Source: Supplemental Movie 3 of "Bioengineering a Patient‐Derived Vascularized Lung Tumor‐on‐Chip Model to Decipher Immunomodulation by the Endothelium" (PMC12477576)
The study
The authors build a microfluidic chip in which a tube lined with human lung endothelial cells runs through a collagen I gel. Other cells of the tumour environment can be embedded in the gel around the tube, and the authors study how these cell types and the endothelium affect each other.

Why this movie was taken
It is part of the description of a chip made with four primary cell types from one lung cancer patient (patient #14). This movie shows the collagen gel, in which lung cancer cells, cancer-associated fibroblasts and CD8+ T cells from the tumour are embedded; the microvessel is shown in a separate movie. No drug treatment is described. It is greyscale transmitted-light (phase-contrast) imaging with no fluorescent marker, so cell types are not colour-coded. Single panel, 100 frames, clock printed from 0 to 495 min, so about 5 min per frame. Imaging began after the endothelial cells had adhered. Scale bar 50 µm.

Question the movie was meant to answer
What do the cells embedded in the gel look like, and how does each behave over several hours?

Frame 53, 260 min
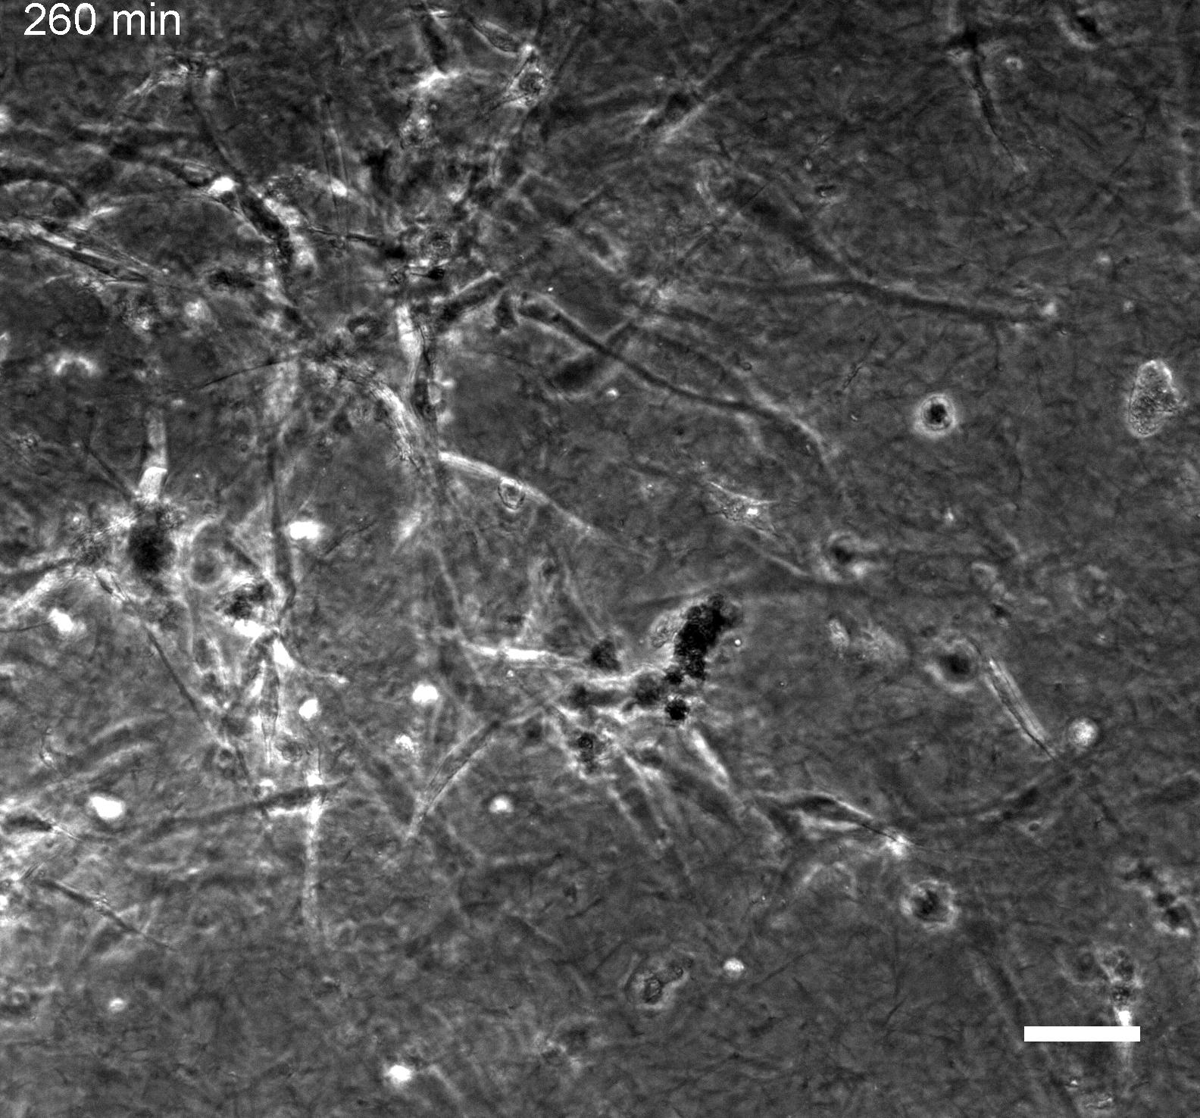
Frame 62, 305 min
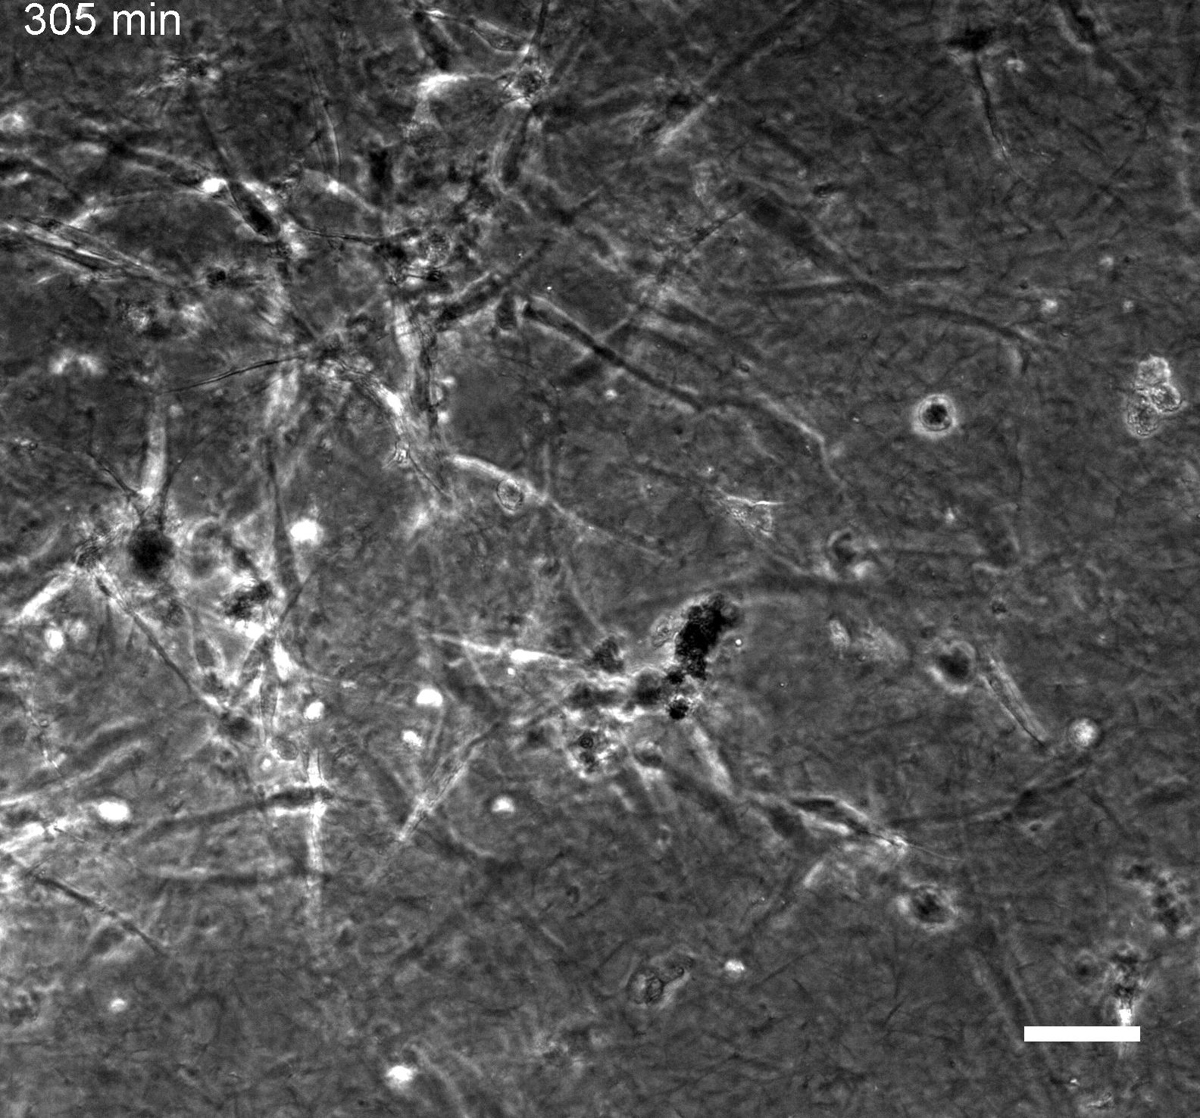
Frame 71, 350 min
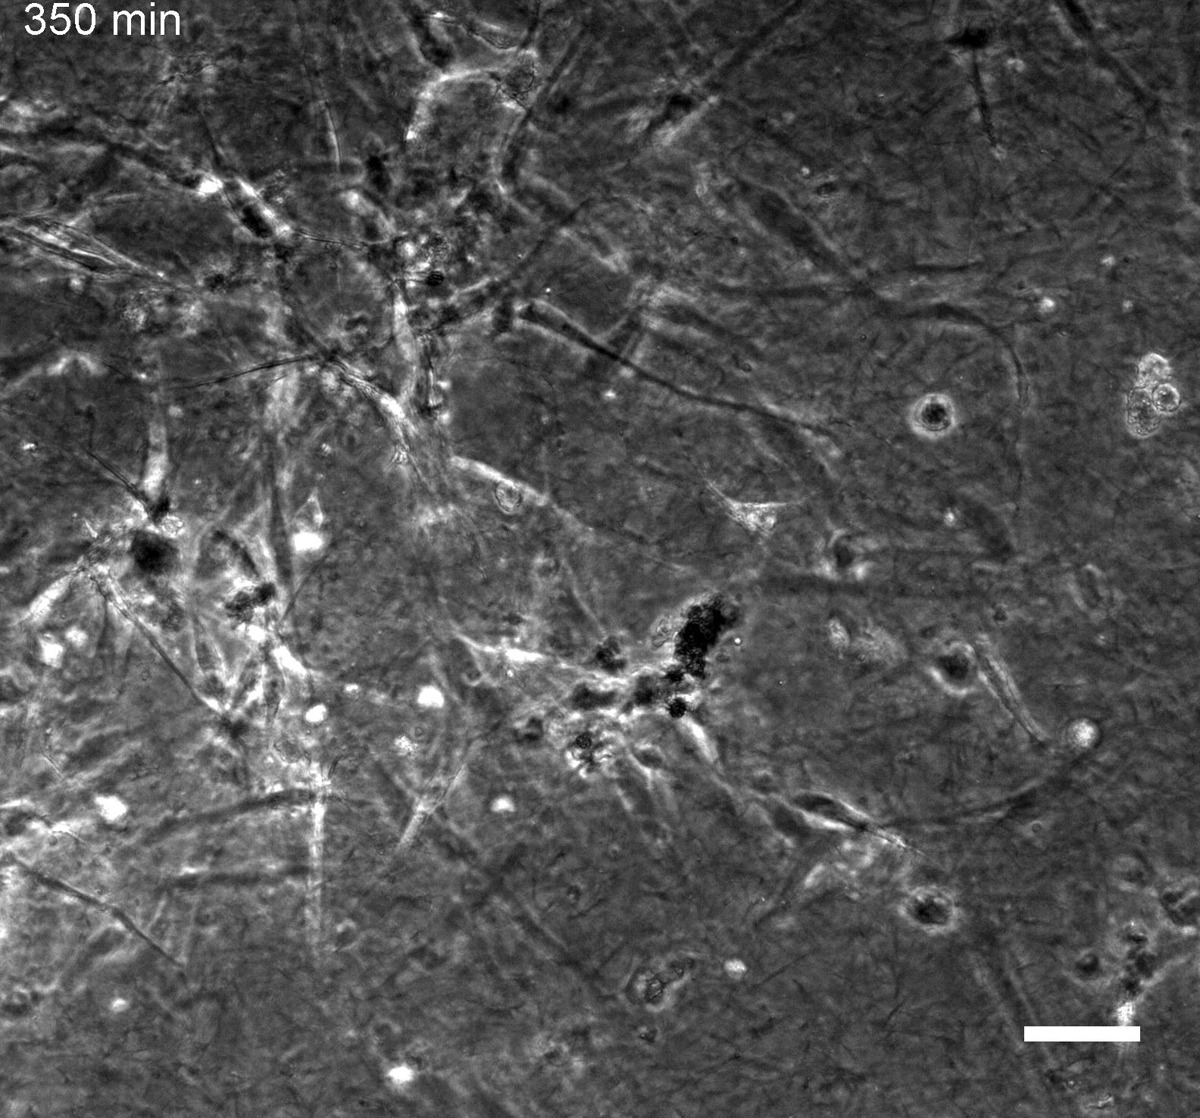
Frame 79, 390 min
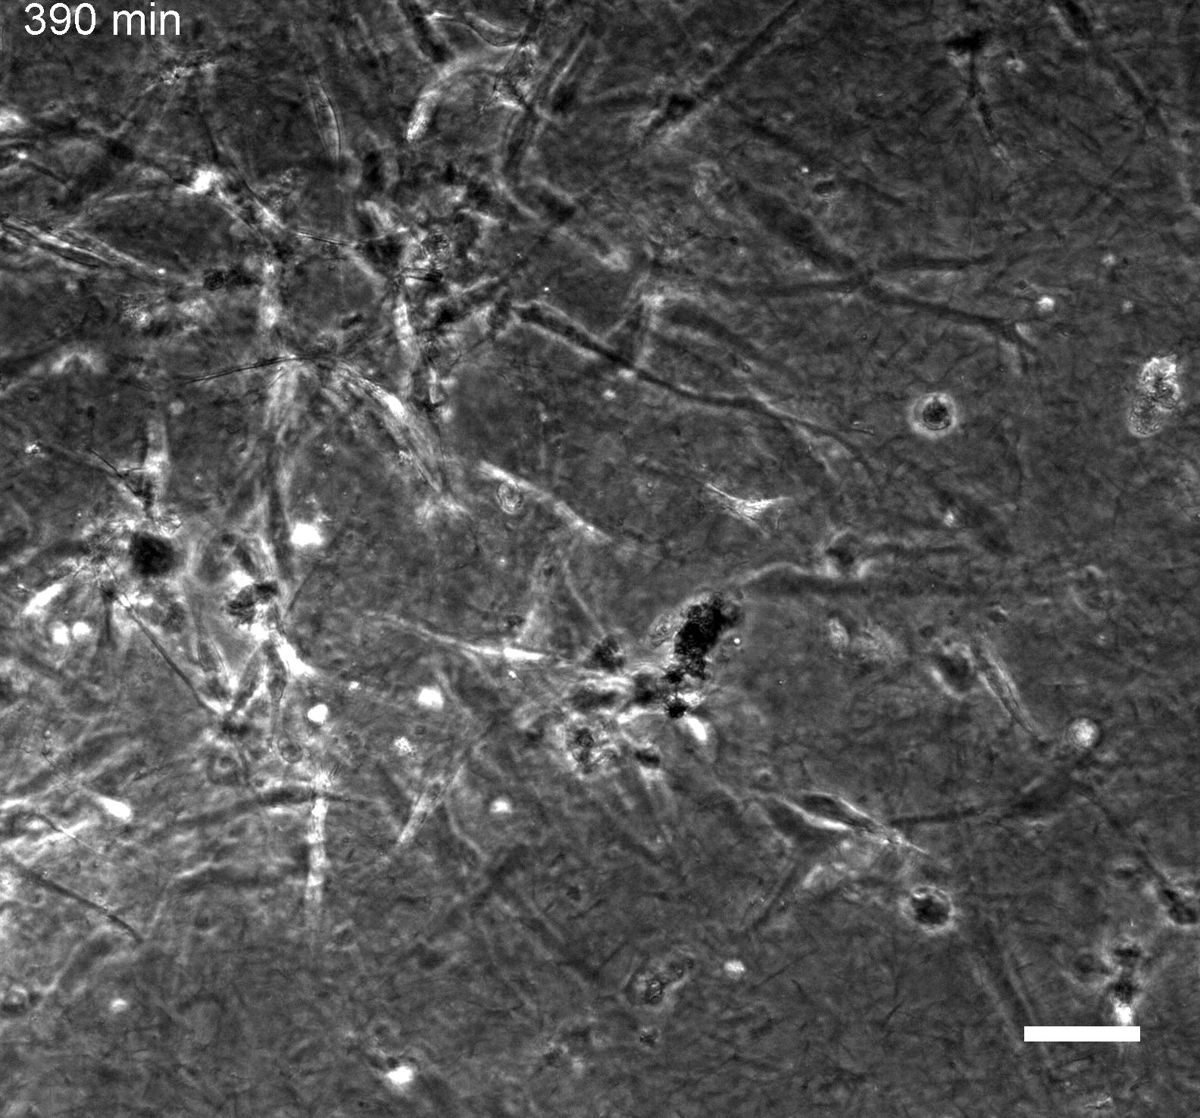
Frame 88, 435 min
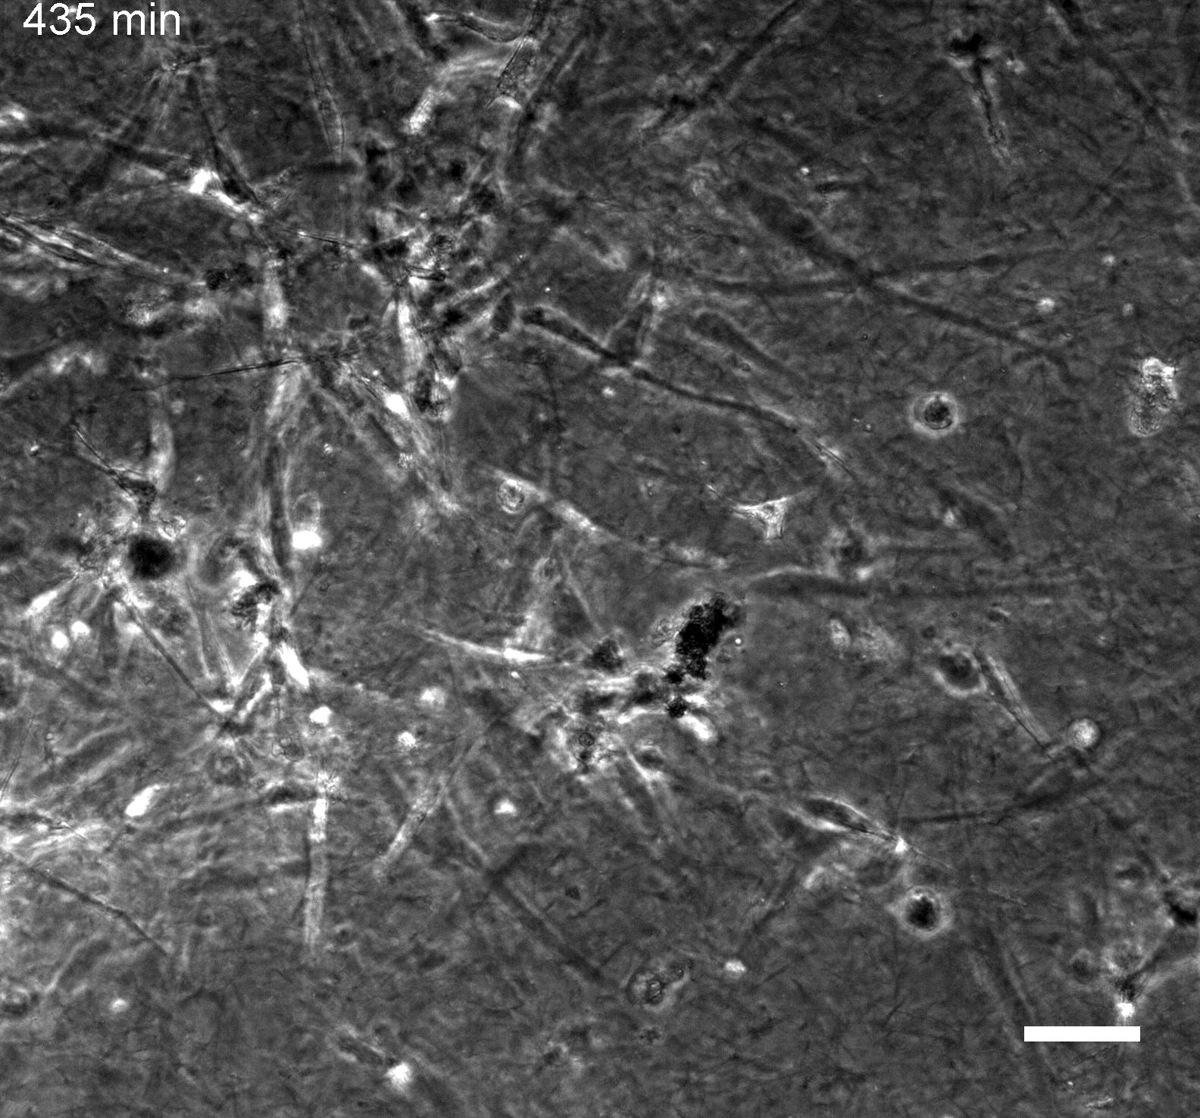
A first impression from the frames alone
A bundle of processes extends into the track vacated by the migrating CAF. Seen: the bright CAF is rooted beside the node at first, with a short bundle ending there. As its rear withdraws, a fan of roughly parallel processes lengthens from the same node along nearly the same diagonal. By about 380-495 min its end lies just behind the departed rear. Inference: this could be follow-the-leader behaviour, with followers using collagen aligned or cleaved by the first cell. Established: fibroblasts can align and remodel collagen and migrating cells can reuse such tracks. Coincidental extension or uncovering of strands hidden behind the bright cell is possible.

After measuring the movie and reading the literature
Strands do not follow the departing cell's track
In one collagen gel recording, an elongated cell pulls its tail away from a knot of fibroblasts, but nearby strands that seem to follow it run about 30-40 degrees off its path, and none is seen lying along the strip it left.

The tests that the proposed mechanism needs most, imaging collagen and blocking its cleavage or cell contraction, cannot be run on this movie. There is also only 1 event, unlabelled and in one plane. What can be tested is whether strands follow the departing cell in direction, place and order.

The departure is real: the rear of the bright elongated cell moves about 33 um down-right, mostly after frame 57. Drift is at most about 2 pixels and no frames repeat. A bundle from the node does sharpen and its outer end shifts by roughly 8 um, an approximate figure because strands cannot be traced singly.

Direction and place speak against following. The cell lies at 19-28 degrees, the bundle at 48-65, and the bundle's end is about 19 um off the cell's axis. Around the node, strand signal rises and stays up in four sampled sectors, 50 to 110 degrees, all off the track, while the 30-degree sector ends near its starting value. In the vacated strip, signal along the track drops from 167 to -4.4, the lowest tenth of 400 random strips. The same measure detects the cell and the bundle. No strand is seen lying along the track by the end.

Order is mixed. Three of the four sectors had risen by frames 25-40, before most of the withdrawal. The fourth, at 50 degrees, rose with or after it. The bundle's root also turns from about 65 to 52 degrees, slightly towards the cell's axis, and the first 15 pixels of the track gain texture, though across the track. The strip is also not as bare as clean gel: 16-17 against 3-8 in most gel strips at the same frames. These points leave room for a mechanical influence of the withdrawal on its neighbours, or for strands unmasked or brought into focus, but not for clear reuse of the path.

A separate process from the lower left shortens towards the same point and adds to what looks like the bundle's end.

The other movies cannot help: Movie 4 is a crop of the same recording without this site and Movie 2 shows the vessel. The paper describes CAFs only as elongated and slow-moving, and Figure 6 and the supplement add nothing on this.

The nearest paper opened reports that cells leaving a mass in collagen mostly take their own paths, and corneal fibroblasts generally move independently in collagen. This single event fits that ordinary picture. Follow-the-leader migration is unsupported here.

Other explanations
1. Follow-the-leader along collagen aligned or cleaved by the first cell: about 4%. For: shared node, the late rise at 50 deg, slight turn of the root, new texture in the first 15 px. Against: that texture lies across the track (86 deg), the signal along the track is in the lowest tenth of random strips, and the bundle end is about 19 um to the side. Collagen imaging and MMP or ROCK inhibition, which the mechanism needs, cannot be run here.
2. Release or tension change: withdrawal unloads the node and neighbours spread or turn without using the track: about 9%. For: timing of the 50 deg sector and the root turn. Against: three sectors rose earlier; one event; no force readout.
3. Strands coming into focus or unmasked by the bright cell's halo: about 7% as the whole explanation, and possibly a contributor. For: one-plane phase contrast, faint early strands. Against: the outer end shifts by about 8 um and drift is small. Local depth cannot be tested.

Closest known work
Nearest opened: PMC8956187. HT-1080 cells in collagen align fibres and persist, but later cells predominantly take their own unique path. Same: cells leave a crowded source without a leader-follower pattern. Differs: fibrosarcoma cells, many tracks. Nothing is left as new.
PMC7552779 (opened): corneal fibroblasts generally move independently in 3D collagen; in fibrin, leading cells lay fibronectin tracks used by cells behind, the behaviour proposed here but not seen.
PMC10431708 (opened): CAFs leave membranous tracks, also in 3D collagen, that guide cancer cells; not visible without label, and the follower is a cancer cell.
PMC4782997 (abstract only): carcinoma cells follow CAF tracks; different follower.
PMC6342997 (abstract only): cancer cells move on fibroblast protrusions in collagen; different event.

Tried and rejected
First kymograph axes missed the bar and mixed in the ring-shaped object. A bar angle from thresholded pixels was corrupted from frame 62 by other bright structures; replaced by structure tensors. Rear threshold 140 fails at frame 30, and all saturate after frame 92; bundle outer ROI at frames 1-20 is contaminated by the bar and not used. My earlier wording that nothing enters the vacated track and that it is as empty as gel was withdrawn after a check. Random strips were drawn over the whole crop, cells included, so the 49th percentile is not a cell-free baseline. Individual strand tips could not be traced, so no proper lag could be computed. Movie 4 is not a replicate.

